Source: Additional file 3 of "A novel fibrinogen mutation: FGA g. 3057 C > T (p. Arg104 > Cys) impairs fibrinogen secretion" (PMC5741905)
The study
The authors describe a family with a novel heterozygous mutation in the fibrinogen gene FGA (Aα Arg104 to Cys, named fibrinogen Caracas IX), found in an 11-year-old girl (the proband) and her father. They test how the variant affects fibrinogen and fibrin clots, using several assays on plasma and on purified protein.

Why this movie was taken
It is one of three clot-growth recordings (control, father, proband); this one is the proband's plasma. A Thrombodynamics Analyser images light scattered by plasma in a cuvette. There is no cell and no fluorescent label; grey level reports scattered light, which increases where fibrin forms. Clotting is activated by tissue factor coated on a plastic surface; the bulk of the plasma contains none. Single panel, with no printed labels, clock or scale bar. The methods state imaging every 15 s over 30 min; how the file's frames map onto that time is not stated.

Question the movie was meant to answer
Where and when does clot form in this plasma, and how do its extent and brightness change over time?

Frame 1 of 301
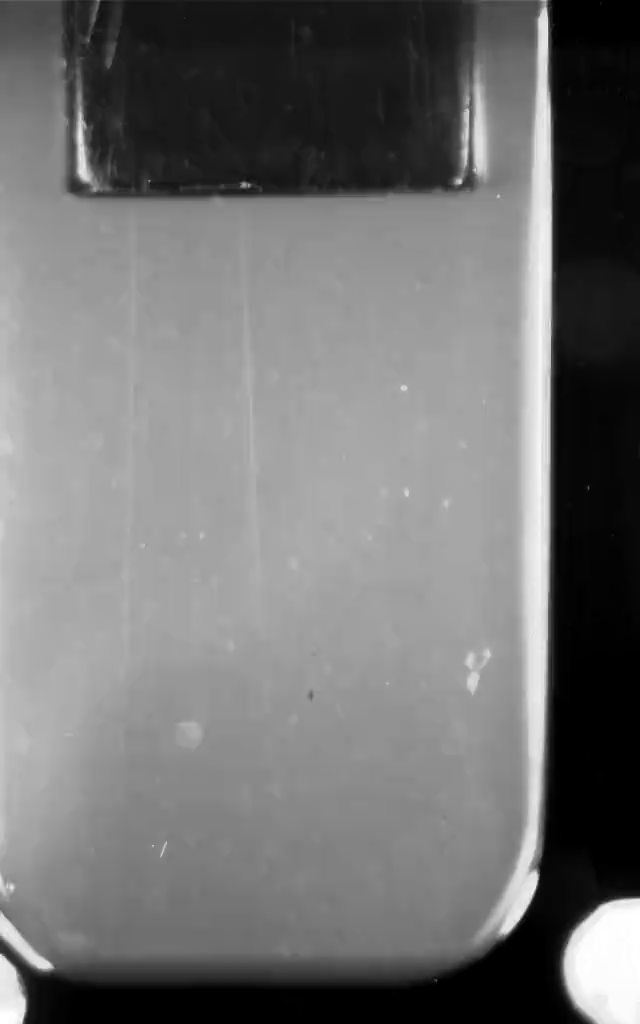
The proband's plasma fills the cuvette, bordering the dark plastic insert whose lower edge presumably carries the tissue factor. Normally, surface tissue factor binds factor VIIa and activates factors X and IX, producing a first burst of thrombin. Thrombin then activates factors V, VIII and XI, so that thrombin generation can spread into plasma that contains no tissue factor, until antithrombin and other inhibitors restrain it. Thrombin removes fibrinopeptides from fibrinogen; the resulting monomers assemble into protofibrils and then thicker fibres, which factor XIIIa crosslinks. Because this plasma is cell-free, extension of the clot depends on diffusion and enzymatic feedback.

The girl is heterozygous, so her fibrinogen is probably a mixture of normal and Aα Arg104Cys chains. The substitution lies in the coiled coil, away from the fibrinopeptide cleavage site, and its new cysteine could form abnormal disulfides. The recording therefore tests clot onset, spread and scattering, which depends on both fibrin amount and fibre structure.

At this point the plasma still appears to be liquid: no distinct fibrin band lines the insert, and the bulk scatters weakly and fairly evenly. That grey is the pre-clot baseline from plasma proteins, lipoproteins and uneven illumination; the isolated bright specks alone are not evidence of clotting.

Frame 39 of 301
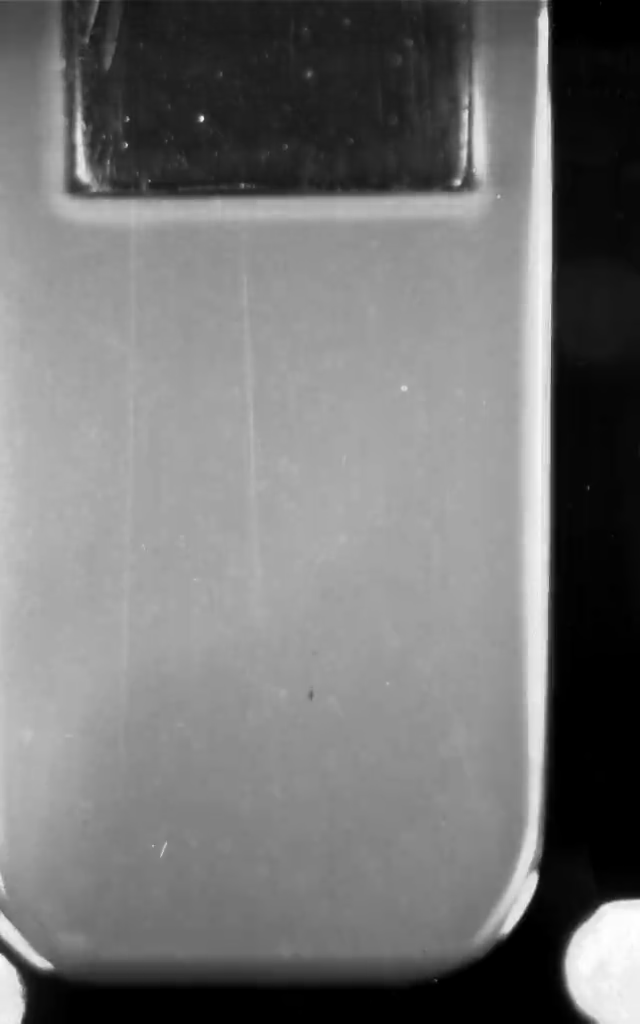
The proband's plasma has passed its lag phase and is building fibrin outward from the activator. Scattering starts to rise against the insert around frames 10-12, forms a distinct band by frame 20, and the band then widens and brightens through frame 39. The lag probably reflects the time factor VIIa-tissue factor needs to generate enough factor Xa and thrombin at the surface. The mixed fibrinogen can therefore polymerise into scattering fibrin. In the control recording the rise is visible by about frame 4, so onset may be later here, provided both files start at the same moment after the plasma meets the activator.

The band behind the front keeps brightening until about frame 30 beside the insert and longer farther out, so fibrin there is probably still accumulating or its protofibrils bundling into thicker fibres. The front stays fairly sharp and parallel to the insert, as expected if thrombin or its activators spread from the surface. The distant plasma shows no separate clots, so activation remains localised.

Fibrin also lines the insert's sides, so my earlier placement of tissue factor on only the lower edge was probably too narrow.

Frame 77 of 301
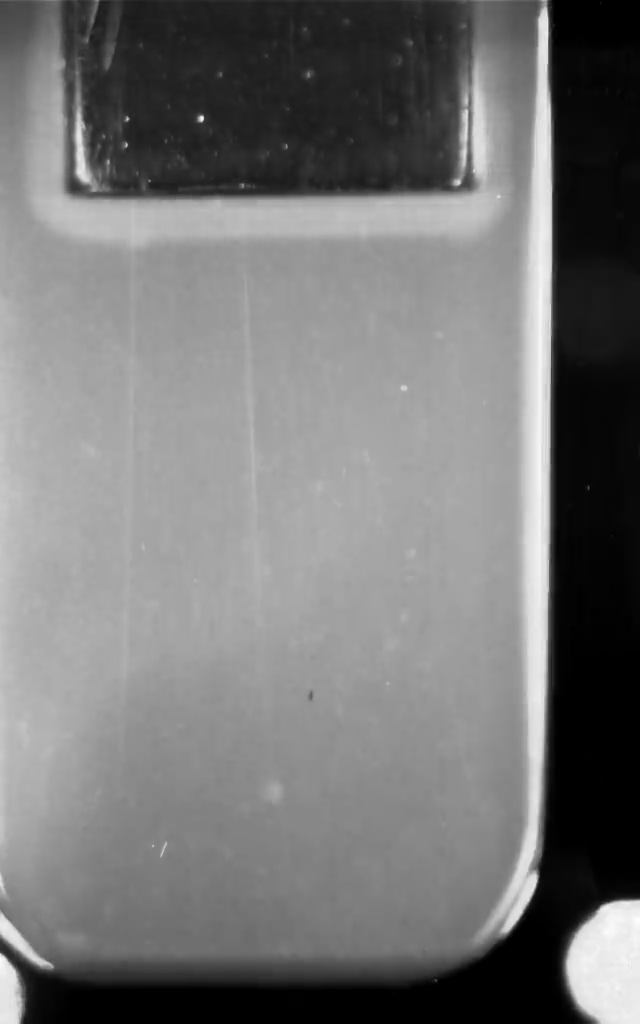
The proband's plasma continues to extend its clot from the activator by adding fibrin at the outer front. The band has widened by roughly 70% since frame 39, but it advances more slowly than during its first widening. Fibrin next to the insert brightens little, while fibrin slightly farther out is still filling in. The early burst near tissue factor has probably given way to propagation, in which factor XIa, IXa-VIIIa and Xa-Va could sustain thrombin while antithrombin and dilution by diffusion limit its reach. Slower growth does not by itself reveal a fibrinogen defect: it depends on thrombin supply as well as polymerisation, and the control's front slows too.

The front stays continuous and rounds the insert's corners, as expected for reactants diffusing from the whole coated surface. It bulges slightly where a fixed streak crosses it, perhaps through local surface activation or an optical effect.

A hazy spot in the distant plasma, traceable from about frame 50, brightens and enlarges while drifting steadily, so that plasma is probably still fluid. It could be a small aggregate, a particle entering the illuminated plane, or an isolated clotting centre carried by flow; its growth so far does not decide between them.

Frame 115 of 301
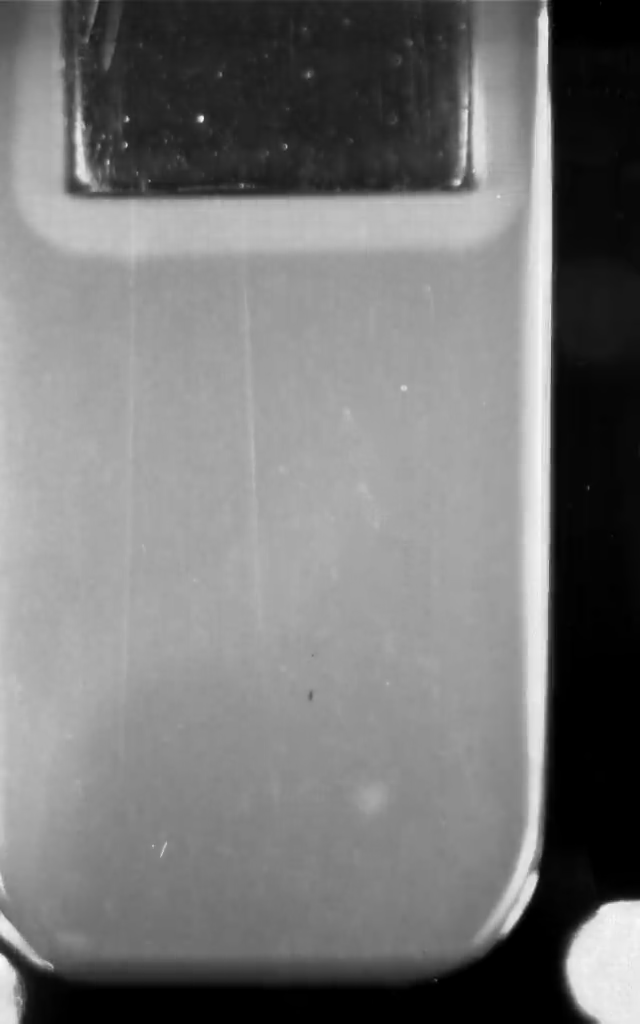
The proband's clot is still propagating: thrombin keeps converting fibrinogen at the outer edge, and the band below the insert widens by roughly a third between frames 77 and 115. The front advances about 80% as far as over the previous interval. Spread by diffusion alone would slow only a little more, to a bit under three quarters, so the pace is compatible with amplification within the plasma but does not demonstrate it. In normal plasma, thrombin spreads mainly by re-activating the cascade ahead of the clot rather than by diffusing from the surface (PMC12758956). Beside the insert, fibrin now nearly reaches the cuvette wall on one flank.

Fibrin already behind the front brightens only modestly, and newly added fibrin scatters almost as strongly. The mixed fibrinogen therefore seems to approach a similar scattering level at each depth. Factor XIIIa crosslinking may continue there, but scattering would not readily reveal it.

The hazy body far from the insert keeps moving sideways at a steady pace, which means the plasma around it is still liquid. As it travels it about doubles in area and triples in total scattering. That growth fits an isolated clotting centre gathering fibrin, though a particle drifting into the illuminated plane remains possible.

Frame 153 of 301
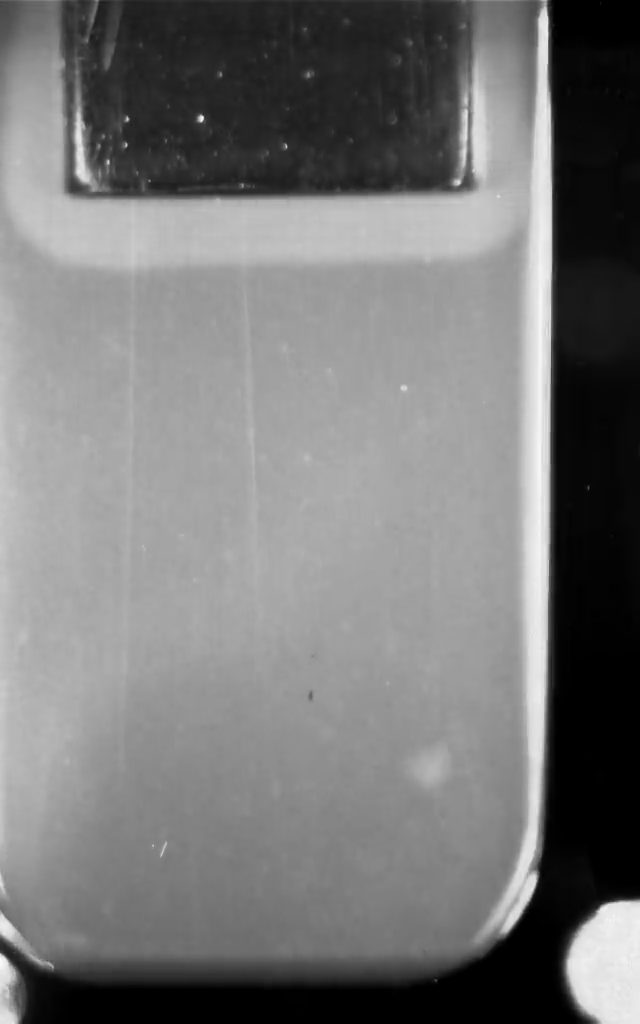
The proband's clot is still adding fibrin at its edge, and propagation slows only gradually. Below the insert the band widens by about a fifth, and the front advances roughly 85% as far as over the previous interval. Antithrombin and other inhibitors are probably removing part of the thrombin, factor Xa and factor IXa near the front, and fibrin may also bind some thrombin, but supply still exceeds removal there. The front slows slightly less than spread by diffusion alone would predict, so feedback through factors XIa and IXa-VIIIa may contribute without being shown. The control's front slows by about as much over the same frames.

Fibrin behind the front brightens by only a few per cent, so growth is mainly outward extension rather than further thickening of existing fibres. The edge remains continuous, with no sign of the clot retreating or dissolving.

The distant hazy body nearly doubles its total scattering and grows in area while drifting toward the side wall and slightly toward the insert. It is probably gathering fibrin as a small isolated clotting centre, although movement into the illuminated plane could add to the effect; its drift shows that the surrounding plasma has not gelled.

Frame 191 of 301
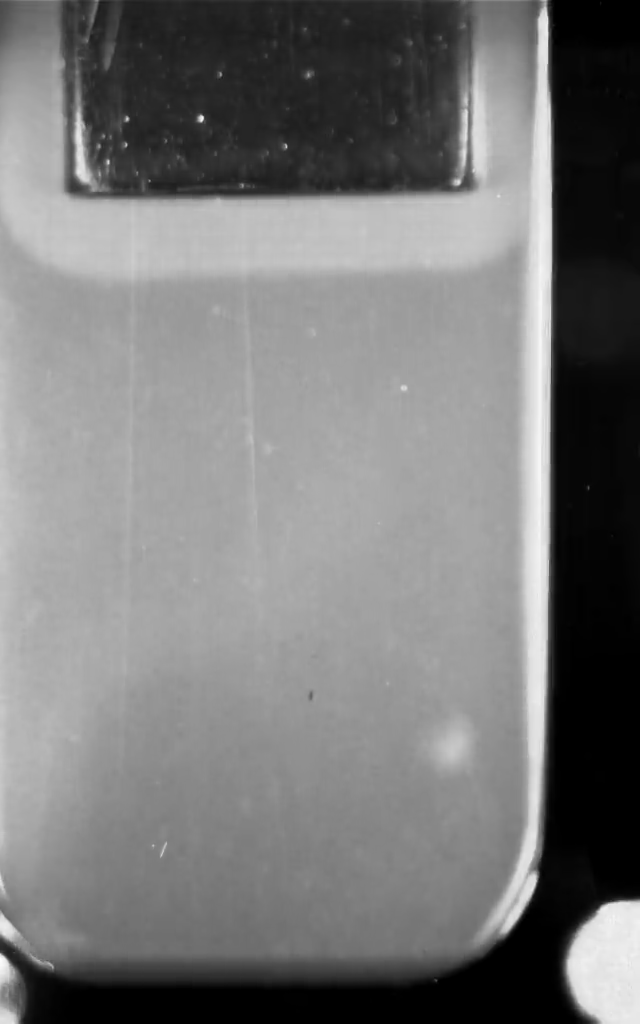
The proband's plasma is still converting fibrinogen to fibrin at the clot's outer edge, and the front keeps slowing gently. Below the insert, the band widens by roughly 15%, advancing about 86% as far as in the previous interval. Some thrombin is still reaching or forming at the front, though this pace does not separate intrinsic amplification from diffusion. Fibrin behind the front changes by only a few per cent, so the existing network shows little further thickening and no visible lysis.

The plasma beyond remains liquid close to the clot: small specks near the front drift sideways and toward the insert, while the distant hazy body drifts toward the opposite side wall. These contrary paths suggest slow circulation, probably convection, which could dilute or carry active factors.

The hazy body's sideways drift fades toward the end of the interval, yet its total scattering rises by about three quarters. Continued growth as it slows makes local fibrin formation around an isolated centre more likely than a particle merely crossing the illuminated plane. In other thrombodynamics work, activator-independent spontaneous clots appear as bright areas within the plasma volume (PMC3909194).

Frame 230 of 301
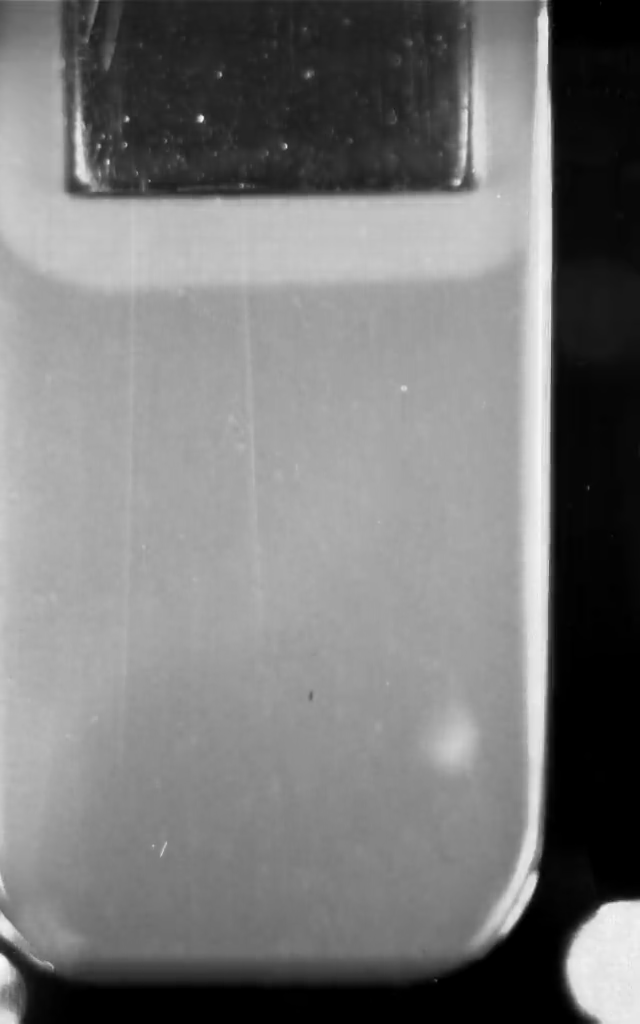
The proband's clot is still converting fibrinogen at its outer edge at a nearly constant pace. Below the insert the band widens by about a seventh, an advance close to that of each of the last two intervals. Active thrombin therefore still reaches or forms at the front, faster than inhibitors remove it. Fibrin behind the edge brightens by no more than a few per cent, with no visible lysis.

A speck just ahead of the front slows from a clear sideways drift to a standstill and meets the advancing edge by the end of the interval. It may be caught in fibrin too sparse to scatter strongly, or simply be in the slow fluid beside a gel. Specks farther out keep moving, so the plasma there remains liquid.

The distant hazy body has nearly lost its sideways drift and creeps toward the insert, but its area grows by almost half and its total scattering by more than half. Growth without travel points to fibrin forming in place, probably a spontaneous clotting centre rather than a particle carried into view. Flow turning along the wall could still explain why it stopped.

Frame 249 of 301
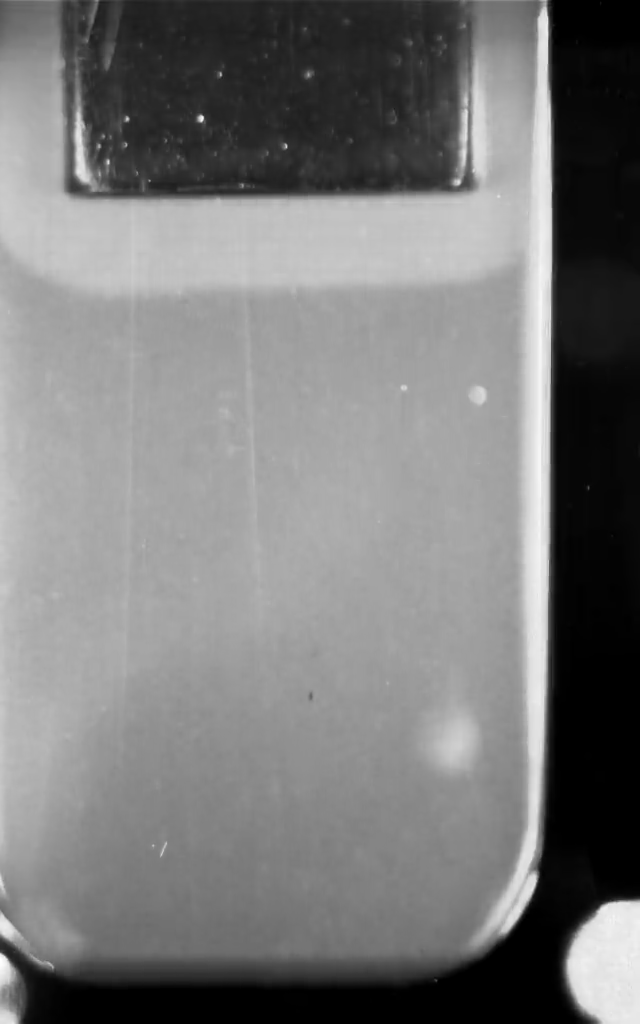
The proband's clot is still adding fibrin at its edge: below the insert the band widens by roughly 4-5% over this shorter interval, a pace similar to or slightly below that of the last one. Some thrombin therefore still outlasts antithrombin at the front, while older fibrin shows no visible lysis.

A small speck ahead of the main front creeps toward the insert until the advancing fibrin meets it, so plasma just ahead of the edge has probably not fully gelled.

The distant hazy body no longer drifts, yet its total scattering rises by about another fifth and a faint plume extends from it toward the insert. This is what a small spontaneous clot growing in place would look like, with the plume perhaps marking fibrin or active factors carried off by slow flow. It remains far from the main clot and spreads much less.

The new round body is not clot: it starts outside the cuvette, crosses the wall unhindered and moves erratically, so it is probably a bubble in the surrounding bath.

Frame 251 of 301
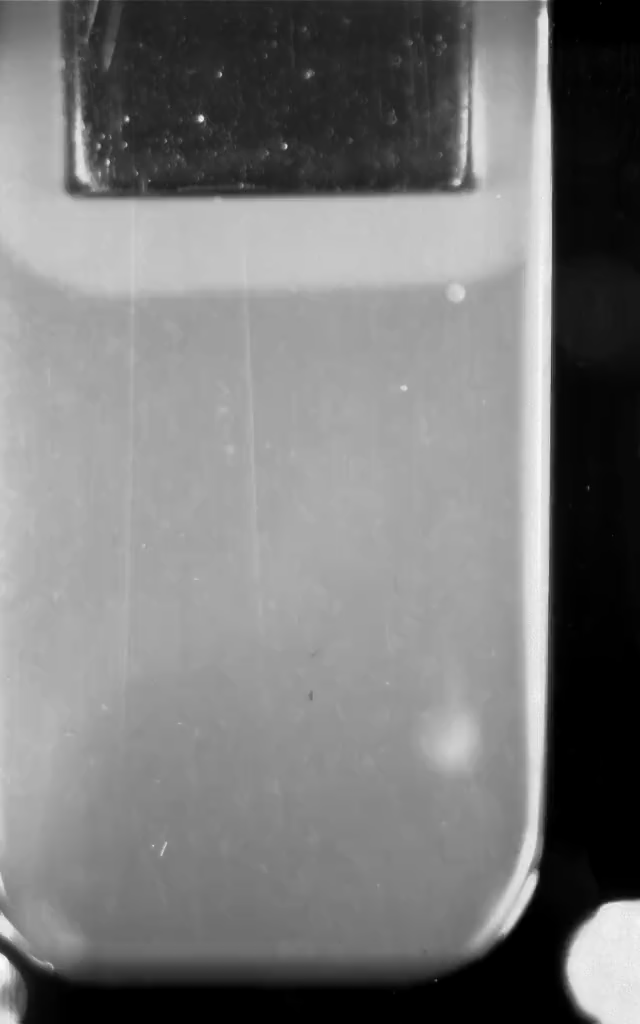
The proband's clot does not detectably advance over these two frames. The interval is too short, at the recent slow pace, to show whether thrombin is still converting fibrinogen at the edge, so this stillness is not evidence that propagation has stopped. The clot brightens by a few per cent in a single step, but the control and the father's recording show the same step at the same frame, so it belongs to the video file and does not report new fibrin.

The round body moves quickly toward the insert and now overlaps the clot's edge, but the front is neither dented nor locally extended there. This fits a bubble in the bath, in line with the cuvette, better than a fibrin fragment in the plasma.

The distant hazy body and its faint plume hold their position; two frames are too few to judge whether this probable spontaneous clot is growing.

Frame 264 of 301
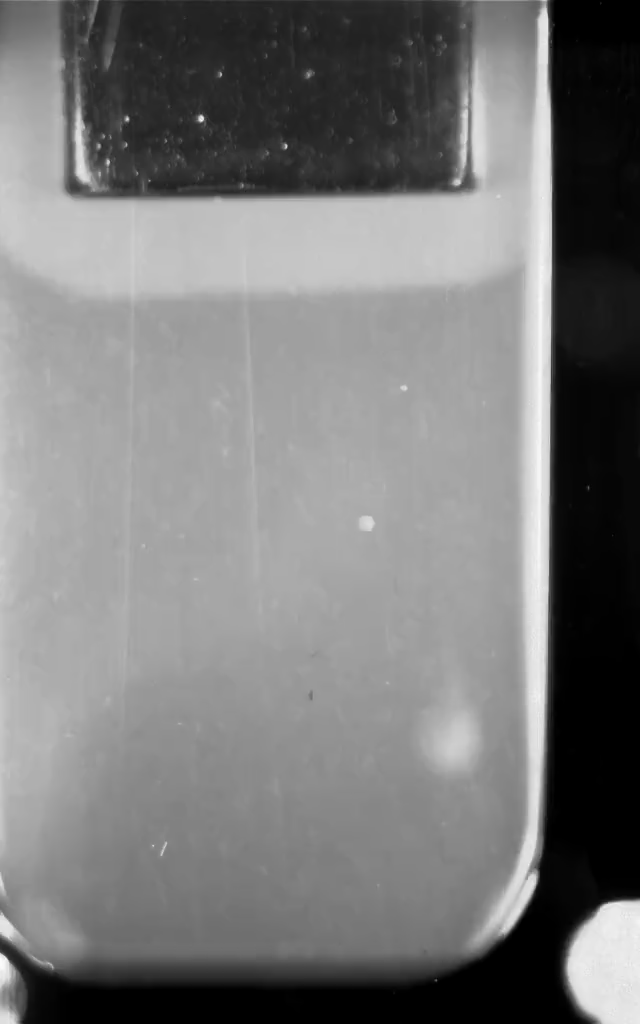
The proband's clot still grows: its edge advances by about 3% of the band's width over these 13 frames, close to the pace of the preceding intervals. Thrombin therefore probably continues to convert fibrinogen at the front. The contour stays smooth and shows no retreat. Slow changes in the older fibrin cannot be judged here, because the compressed file repeats the same image of the clot's interior; only gross lysis can be excluded.

The distant hazy body stays in place with its faint plume toward the insert, and it continues to enlarge by roughly a tenth, as expected of a small clot growing where it sits.

The round body turns away from the clot, comes back toward it and leaves again, so my picture of a bubble simply rising in the bath was wrong. It may be a bubble carried by circulating bath water. The bright speck it passes is a fixed mark, probably on the cuvette, so its stillness says nothing about depth.

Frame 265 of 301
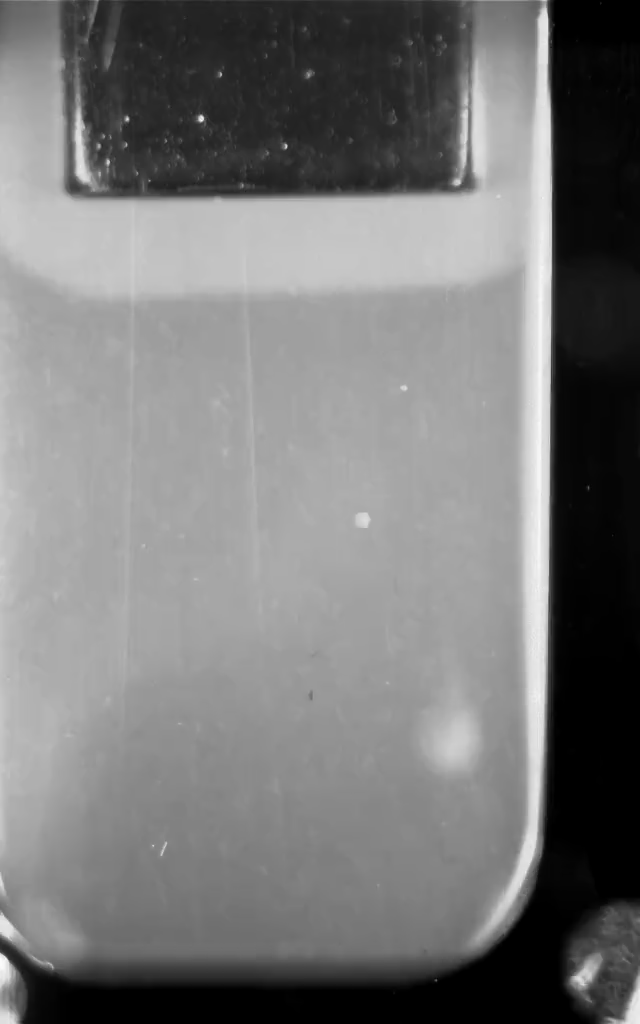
The proband's clot does not visibly change over this single frame. Its edge keeps essentially the same position and contour. At the recent slow pace, one frame is too short to show whether thrombin is still converting fibrinogen at the front.

The only large change lies outside the plasma: a structure beside the cuvette's lower corner abruptly loses its glare, along with a sliver of reflection on the adjacent wall. Plasma and clot scattering hold steady, and the same structure darkens in the father's recording at a quite different frame, so this is a local change in reflected light, not fibrin forming or dissolving.

The distant hazy body and its plume also stay put, which neither supports nor weakens the reading of a small clot growing in place. The round body shifts only slightly, toward the insert.

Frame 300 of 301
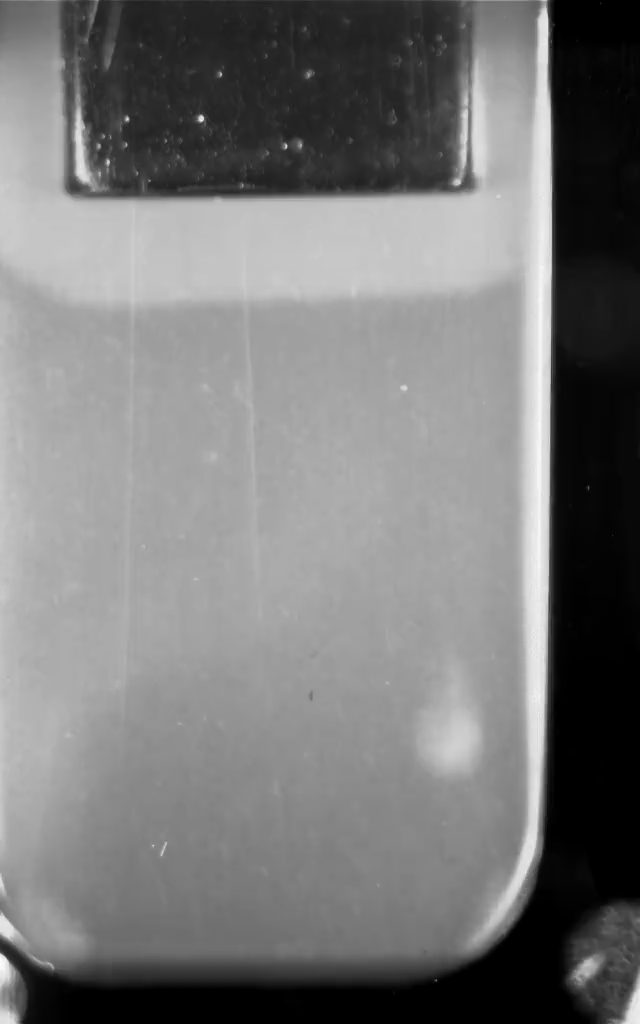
The proband's clot is still growing as the recording nears its end. Fibrin adds roughly another 9% to the band below the insert, at a pace similar to the recent one. Probably a little thrombin still outlasts its inhibitors at the front. No gross lysis appears, though the file repeats nearly the same image of the clot's interior, so slow changes in older fibrin cannot be judged.

Faint specks ahead of the front still drift slowly sideways, which argues that the plasma there has not fully gelled. The distant hazy body barely moves, but its total scattering rises by about a third and its plume lengthens and becomes more distinct. Growth in place, with a fairly rounded outline, is best explained by a spontaneous clot forming independently of the main front, with some fibrin or active factors perhaps drawn out by slow flow; an aggregate gathering fibrin would look similar.

Probably the same round body, now blurred, wanders over the clot, back to its edge and finally over the solid insert, moving as erratically as before and without deforming the fibrin. A body embedded in the gel could not do that, so it most likely lies outside the plasma.

